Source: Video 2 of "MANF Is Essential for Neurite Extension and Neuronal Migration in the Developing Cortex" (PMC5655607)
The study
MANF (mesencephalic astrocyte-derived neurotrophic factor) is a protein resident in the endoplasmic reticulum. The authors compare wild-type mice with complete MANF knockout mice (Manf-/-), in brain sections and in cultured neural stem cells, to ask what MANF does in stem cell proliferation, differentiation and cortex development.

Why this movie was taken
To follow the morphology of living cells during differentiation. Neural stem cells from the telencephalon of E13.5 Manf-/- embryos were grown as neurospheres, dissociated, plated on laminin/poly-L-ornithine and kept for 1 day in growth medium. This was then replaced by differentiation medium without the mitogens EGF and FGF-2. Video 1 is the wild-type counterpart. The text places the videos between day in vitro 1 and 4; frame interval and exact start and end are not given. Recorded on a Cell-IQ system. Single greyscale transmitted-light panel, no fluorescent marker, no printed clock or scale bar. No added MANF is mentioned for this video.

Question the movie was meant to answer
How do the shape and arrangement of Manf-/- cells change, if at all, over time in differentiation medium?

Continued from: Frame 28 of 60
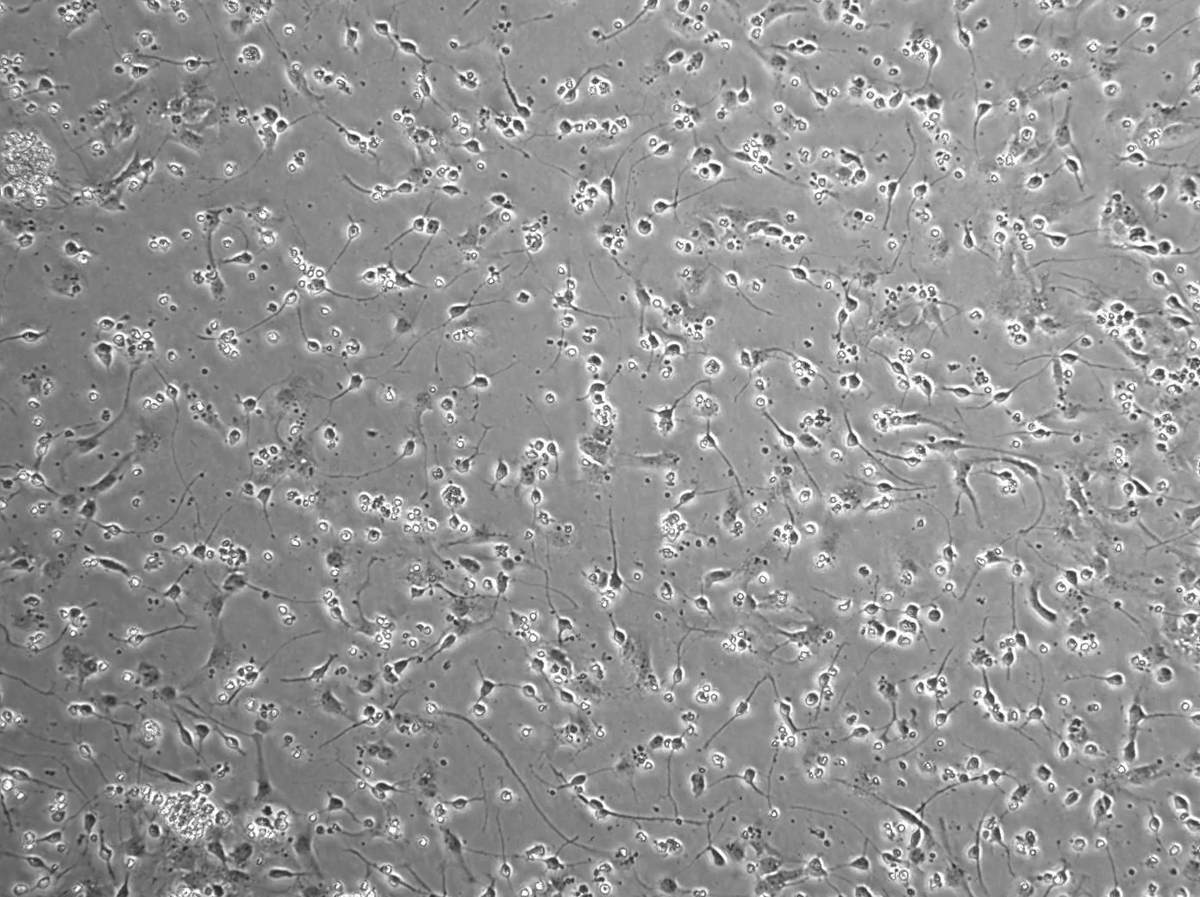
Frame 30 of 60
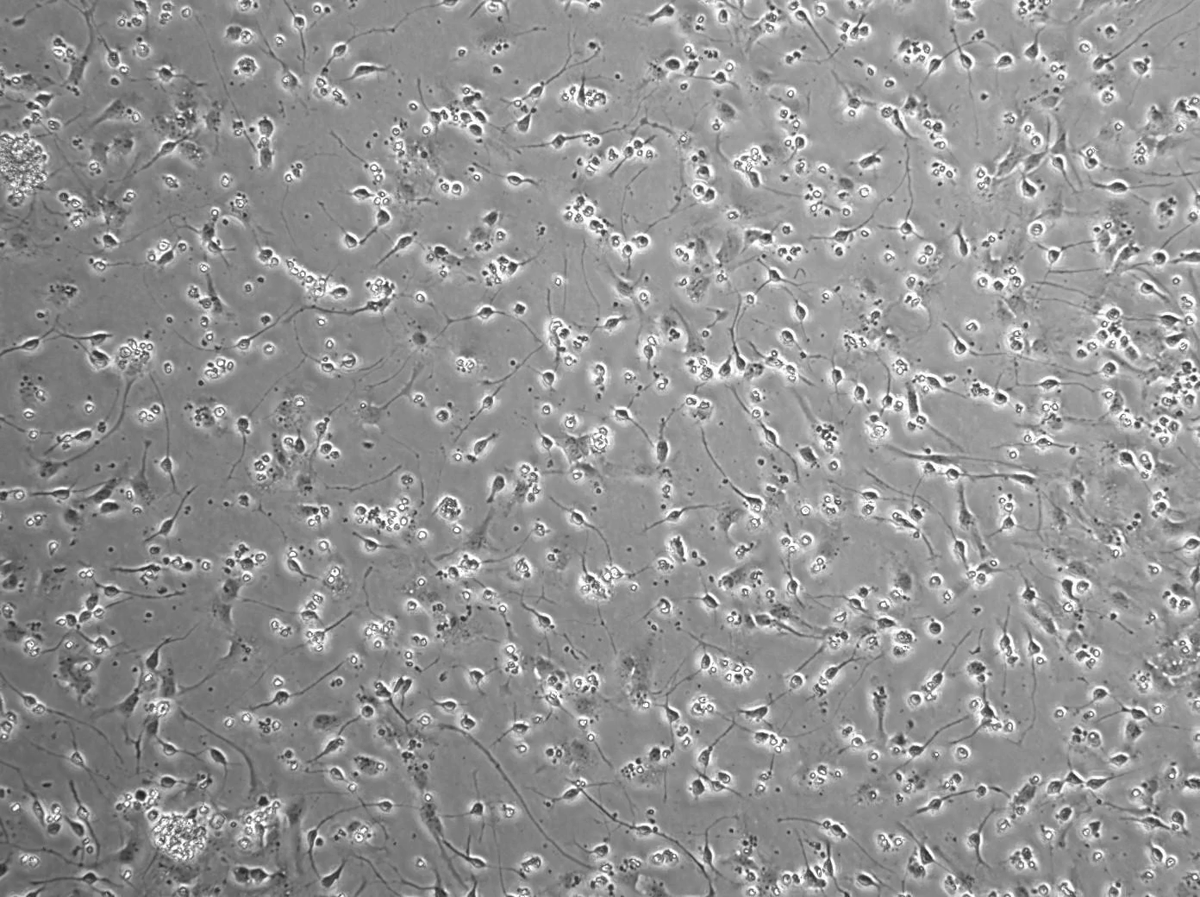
Some Manf-/- cells are spreading onto open laminin while thin-process cells keep exchanging partners. Above the blebbing cluster, what looks like the same small, dark cell flattens nearly in place, then shows a broad body with fine processes radiating from it. This fits actin-driven spreading with new integrin grip, perhaps toward a glial-like form, although a cell passing through the same spot could look alike.

A process bridge just above it persists, and by now a slender cell runs into it, so some contacts outlast several frames. Elsewhere, the upright chain of cells in the centre has dispersed. In the stout group right of centre, the hooked process is gone while straight, aligned ones remain, so that group is less fixed than I suggested.

The left sphere remnant swings inward and back again, suggesting loose tethering or drift rather than sustained traction. The thick curved process in the lower centre persists, and overall density has not clearly changed.

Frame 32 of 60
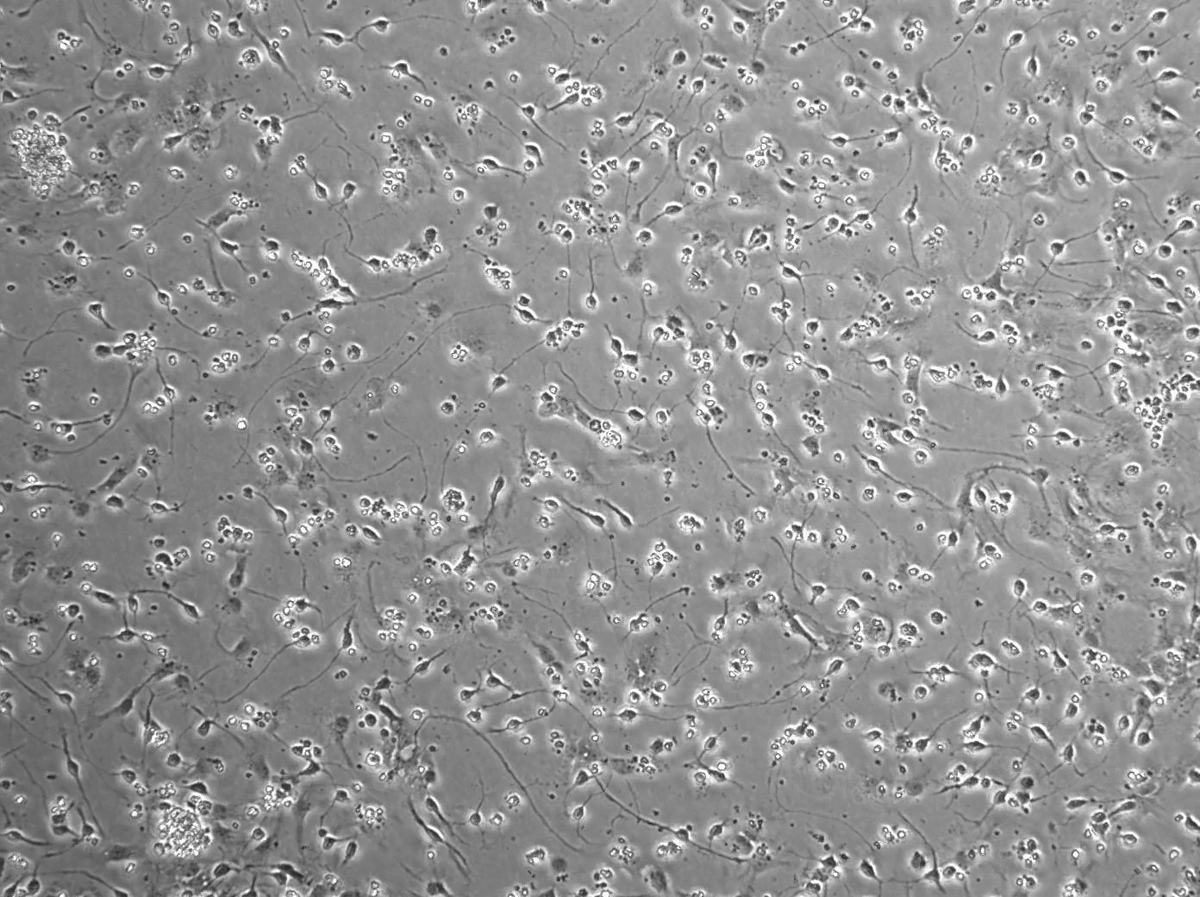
The Manf-/- cells keep reaching long distances without settling into a fixed network. Above the blebbing cluster, long thin processes now sweep diagonally across what was mostly open laminin; one runs to a slender cell near the earlier bridge, which is no longer recognisable. That cell may have moved while leaving a trailing process, or a neighbour's process may have grown to meet it.

Beside the cluster, a teardrop cell stays in place while its body narrows and a process lengthens toward flat cells below, so shape change need not involve travel. To the right, a broad cell draws out into a thick strap against a granular group, probably by remodelling its cytoskeleton and laminin grip.

The stout parallel processes right of centre have given way to an arched one, further weakening my claim that they were stable. The left sphere remnant shifts inward again, consistent with loose tethering. The thick curved process in the lower centre still persists, and density has not clearly changed.

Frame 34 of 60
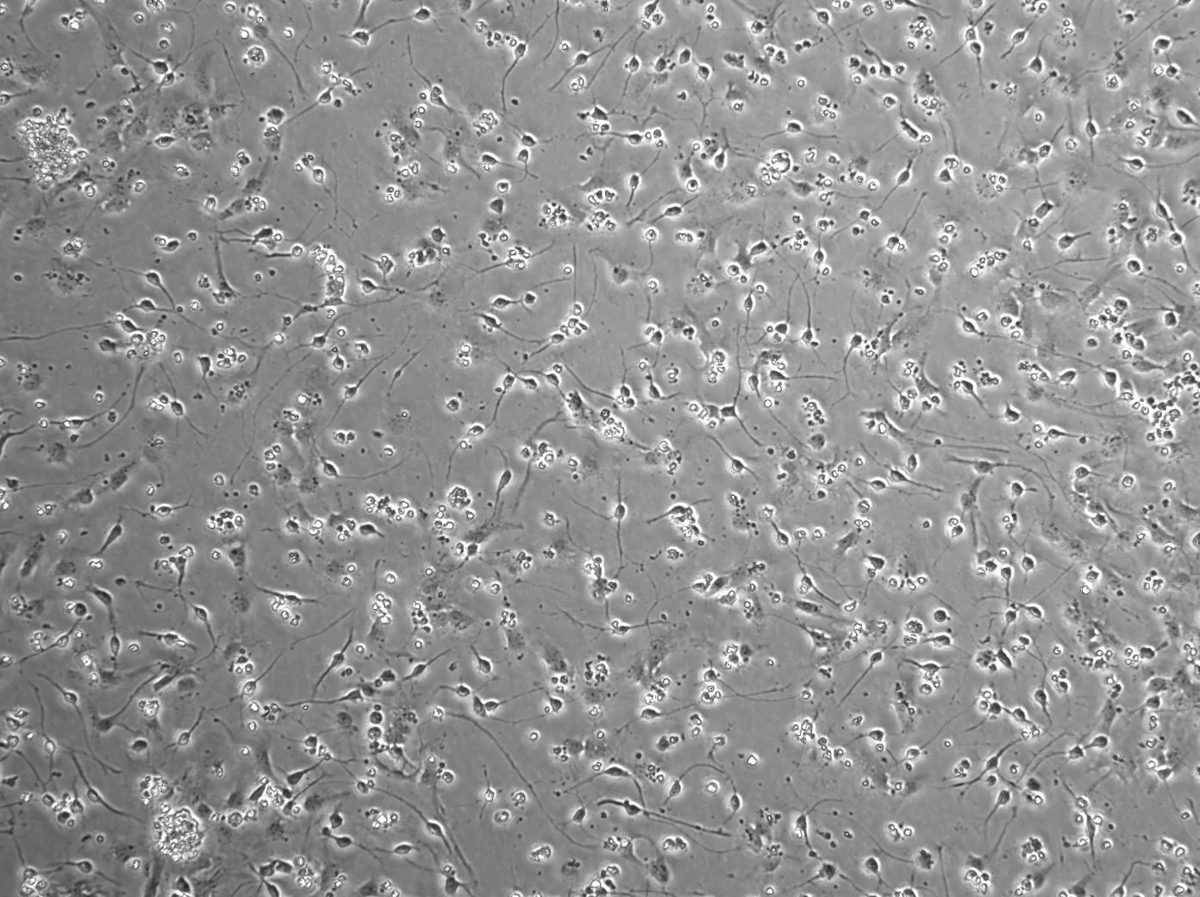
Some Manf-/- cells again migrate by drawing their bodies into processes they have already laid down, as the forked cell did. To the left of the blebbing cluster, a slender cell's body advances by about one and a half body lengths over two steps into its long curved process while the far tip stays almost fixed, so the process shortens from behind. This resembles somal translocation in young neurons, where motors and actomyosin pull the nucleus forward along an anchored leading process, but identity needs markers.

In the lower left, more cells have narrow bipolar bodies lying free on laminin, while the sweeping processes above the blebbing cluster have mostly gone.

Right of centre, the arched process has remodelled into a broad cell with a downward strap and a long side arm, so the group endures although its form does not. The thick curved process in the lower centre persists. The blebbing cluster stays put, and density has not clearly changed.

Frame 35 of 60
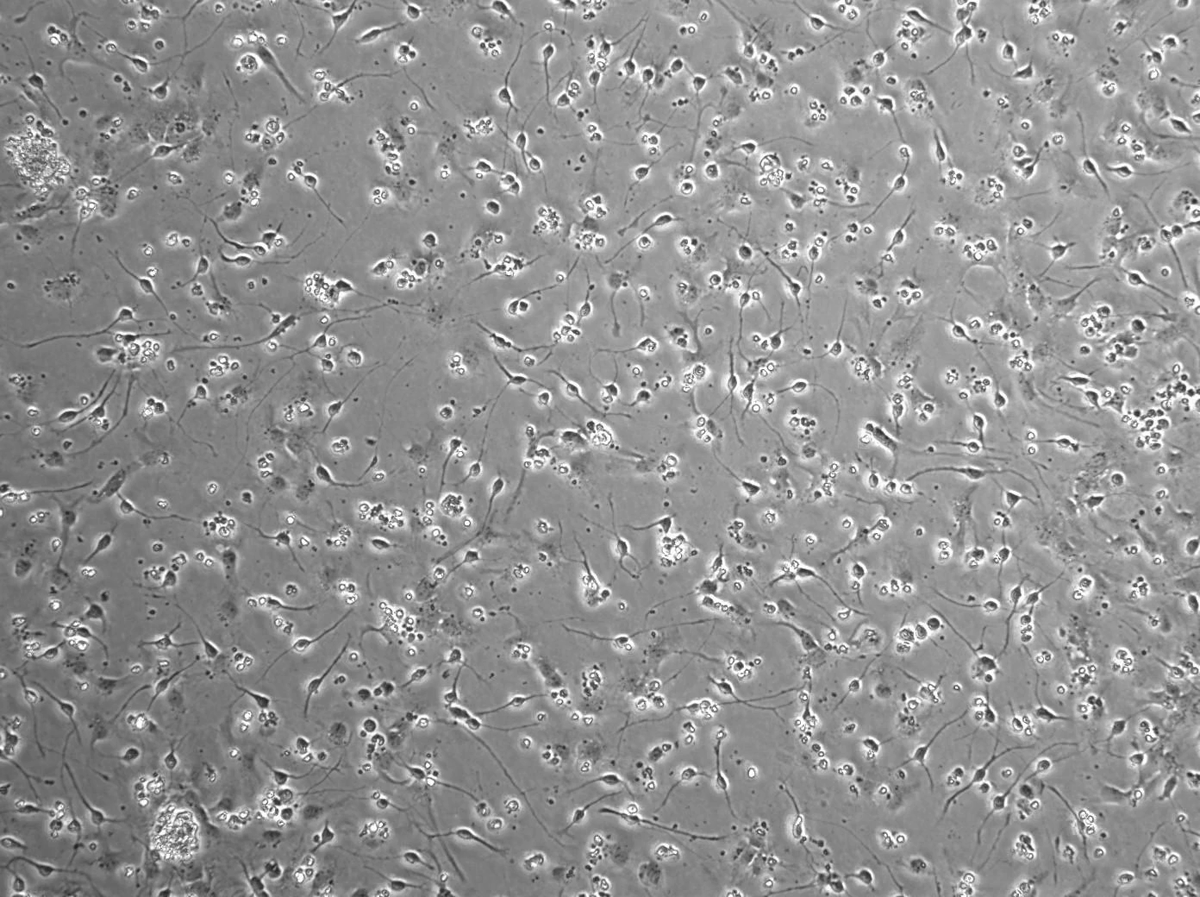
The Manf-/- cells continue to move along processes they have already laid down, strengthening the earlier somal-translocation reading. In the lower left, a body that sat at the lower end of a long, thin strand apparently jumps about four body lengths up it in one step, while both ends of the strand stay in place. Below and right of the blebbing cluster, an upright bipolar cell's body now lies about one to two body lengths further down while its lower tip stays near the same place; its lower process now splits into a narrow loop. The tip probably holds on laminin while actomyosin and microtubule motors pull the nucleus forward. The slender cell left of the cluster barely moves; its curved leading process is thicker and shorter, and a spindle-shaped cell or swelling now lies at its far end.

Above the cluster, what appear to be the same three closely linked cells spread apart: one becomes multipolar and another a long spindle. A loose grouping can therefore break up, although identity across this step is uncertain.

Right of centre, the broad cell narrows into a horizontal spindle, and its downward strap fades. The thick lower-central process persists, and density has not clearly changed.

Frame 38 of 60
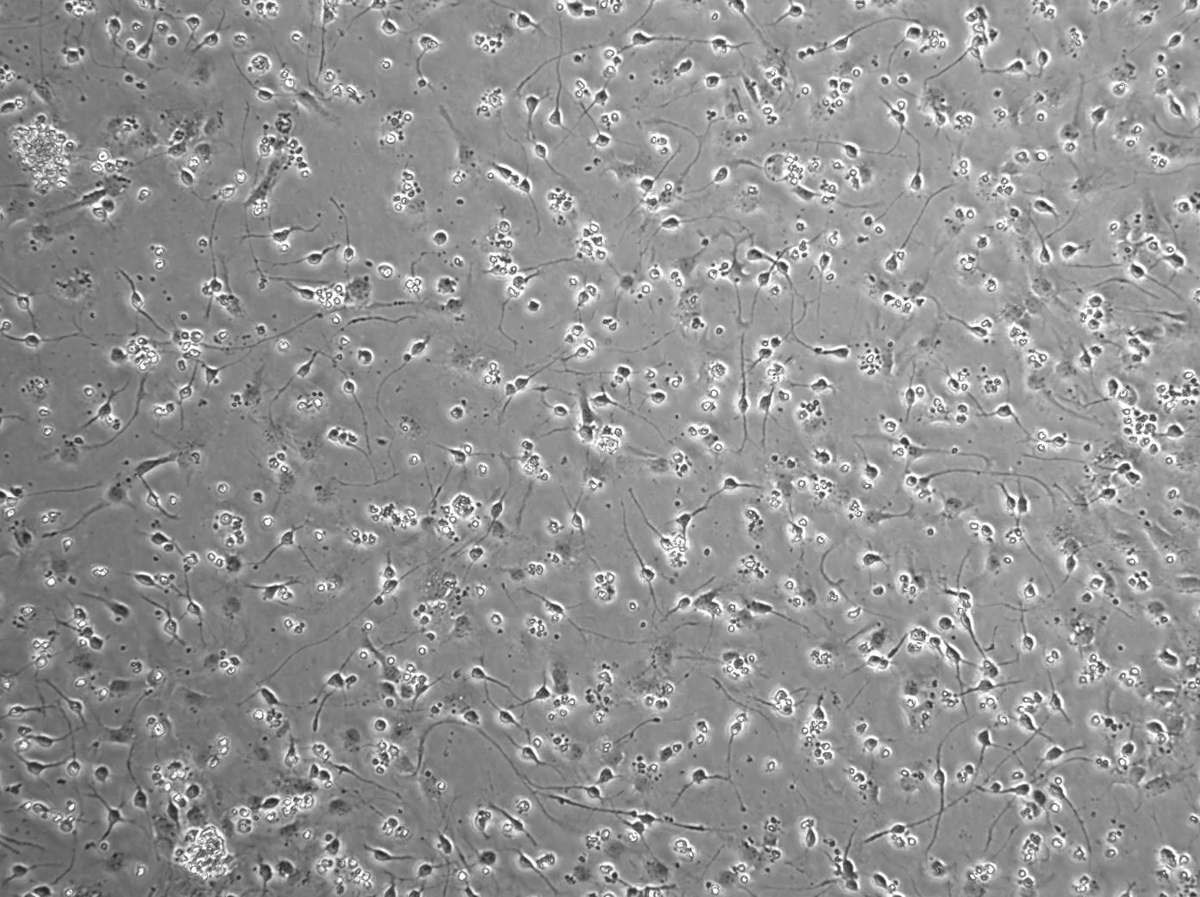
Manf-/- cells are shuttling along long processes that outlast each position of the body. In the lower left, the body that had moved up the thin strand is gone from there in the next frame; a body lies at the strand's lower end, about four body lengths away, and stays nearly still through the current frame. The simplest reading is that the cell went back to the end it had just left, although another dark cell was already there and the two could have exchanged places. The strand keeps its course and far end meanwhile. Migrating cortical neurons elsewhere can leave an axon behind in this way, but without markers this may only be a trailing process or a shared track.

The slender cell left of the blebbing cluster disappears from its stopping place while its curved process remains as a thin line. That line is now attached at its other end to a body further along, which then moves away upward, so the cell may have passed through its own leading process, or a neighbour may be using it.

The lower-left clump has shifted modestly inward, slightly more than surrounding landmarks, so it is less fixed than I described. The thick lower-central process persists, the blebbing cluster stays put, and density has not clearly changed.

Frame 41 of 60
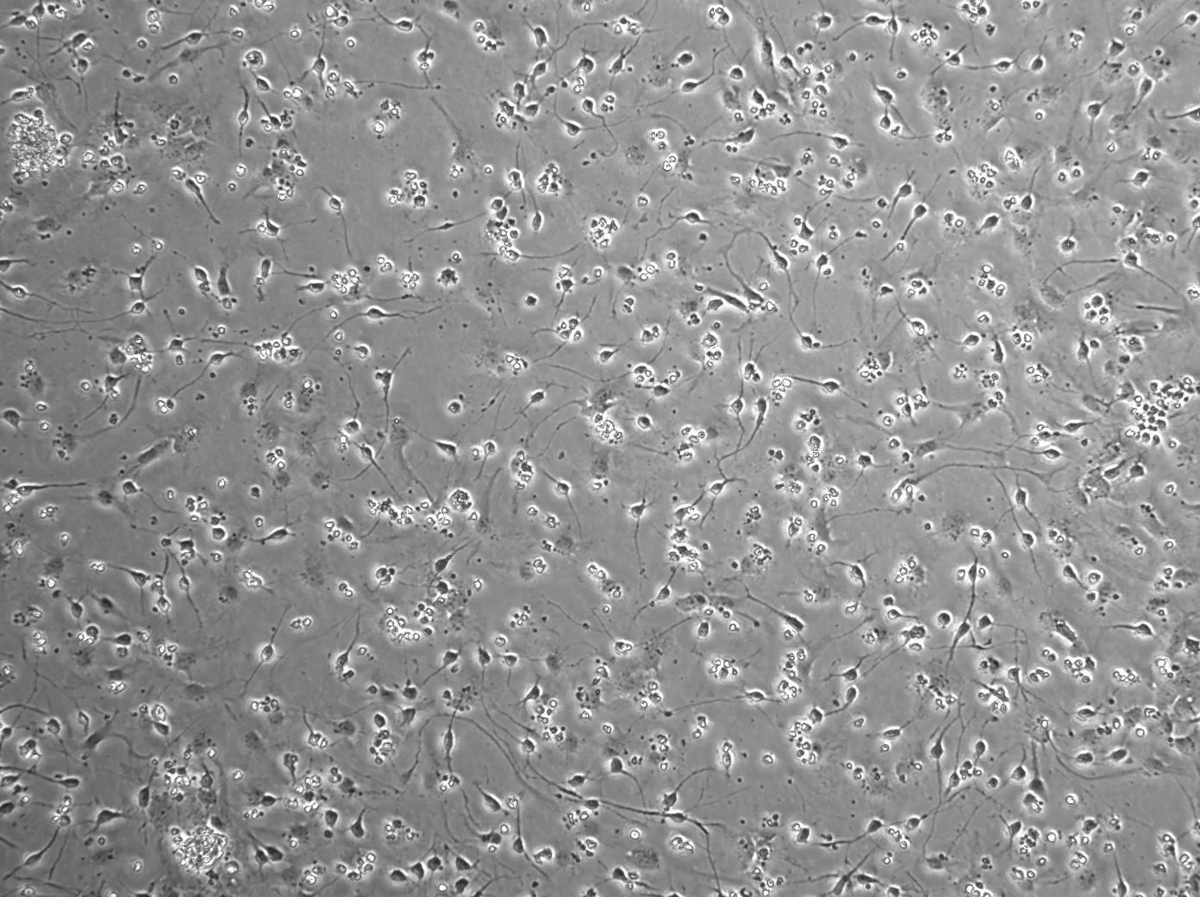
Manf-/- cells come and go along process tracks that themselves persist. In the lower left, the bodies at the foot of the long strand change shape and place, but a faint thread along the same course is still present in the current frame. Beside it, a rounded cell becomes a spindle and lies about two body lengths further up. This weakens the idea that the thread belonged to one migrating cell and favours a process, or a bundle of processes, that neighbours can use as a track.

Against the blebbing cluster, a dark teardrop cell and a pale, flat cell first lie together. The dark one shifts slightly down its own process and has left by now, while the pale one remains with a strap-like process rising from it. They are probably two cells of different form rather than one cell spreading. Contact with the dying cells might allow clearance, but no uptake is visible.

The curved process in the lower centre persists, now with parallel strands and differently placed bodies along it, so it is probably a bundle that guides migrating cells. Density and the overall mix of shapes have not clearly changed.

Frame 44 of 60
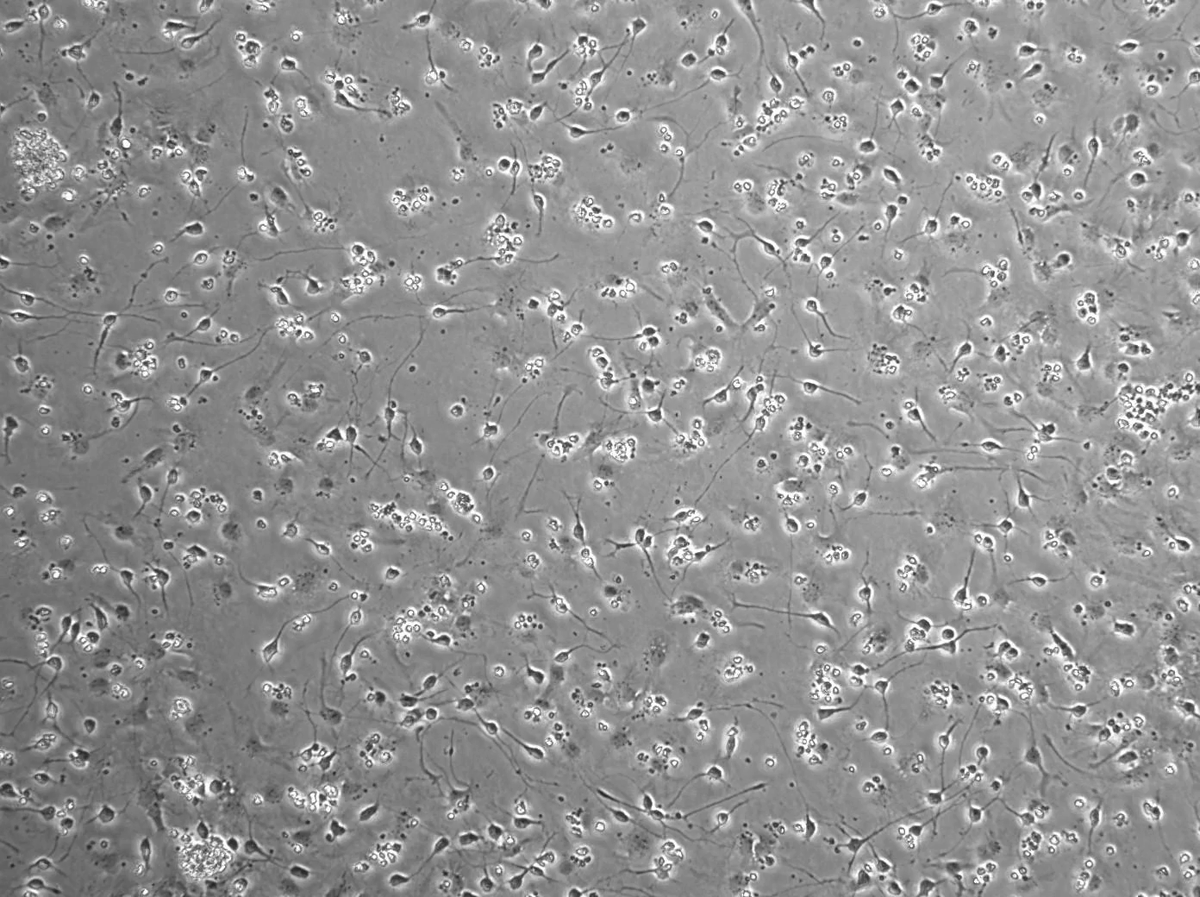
Manf-/- cells are moving along one of their longest-lived process tracks, which still holds. The curved bundle in the lower centre keeps its whole upper arch, and several bodies now sit at new places along it; only its continuation toward the lower right has become discontinuous. This supports a shared track that cells use in turn, probably held by mutual adhesion and grip on laminin.

Below and right of the blebbing cluster, a spindle cell puts a long process out to the right and then shifts its body about one and a half body lengths into it. This again fits movement of the nucleus in bursts along an anchored leading process, as seen in migrating neurons elsewhere.

Against the cluster, the pale flat cell keeps its place while its rising process broadens into a strap and then thins to a faint remnant, so process shape can change without travel. The cluster itself has not moved relative to its surroundings. Overall density has not clearly changed.

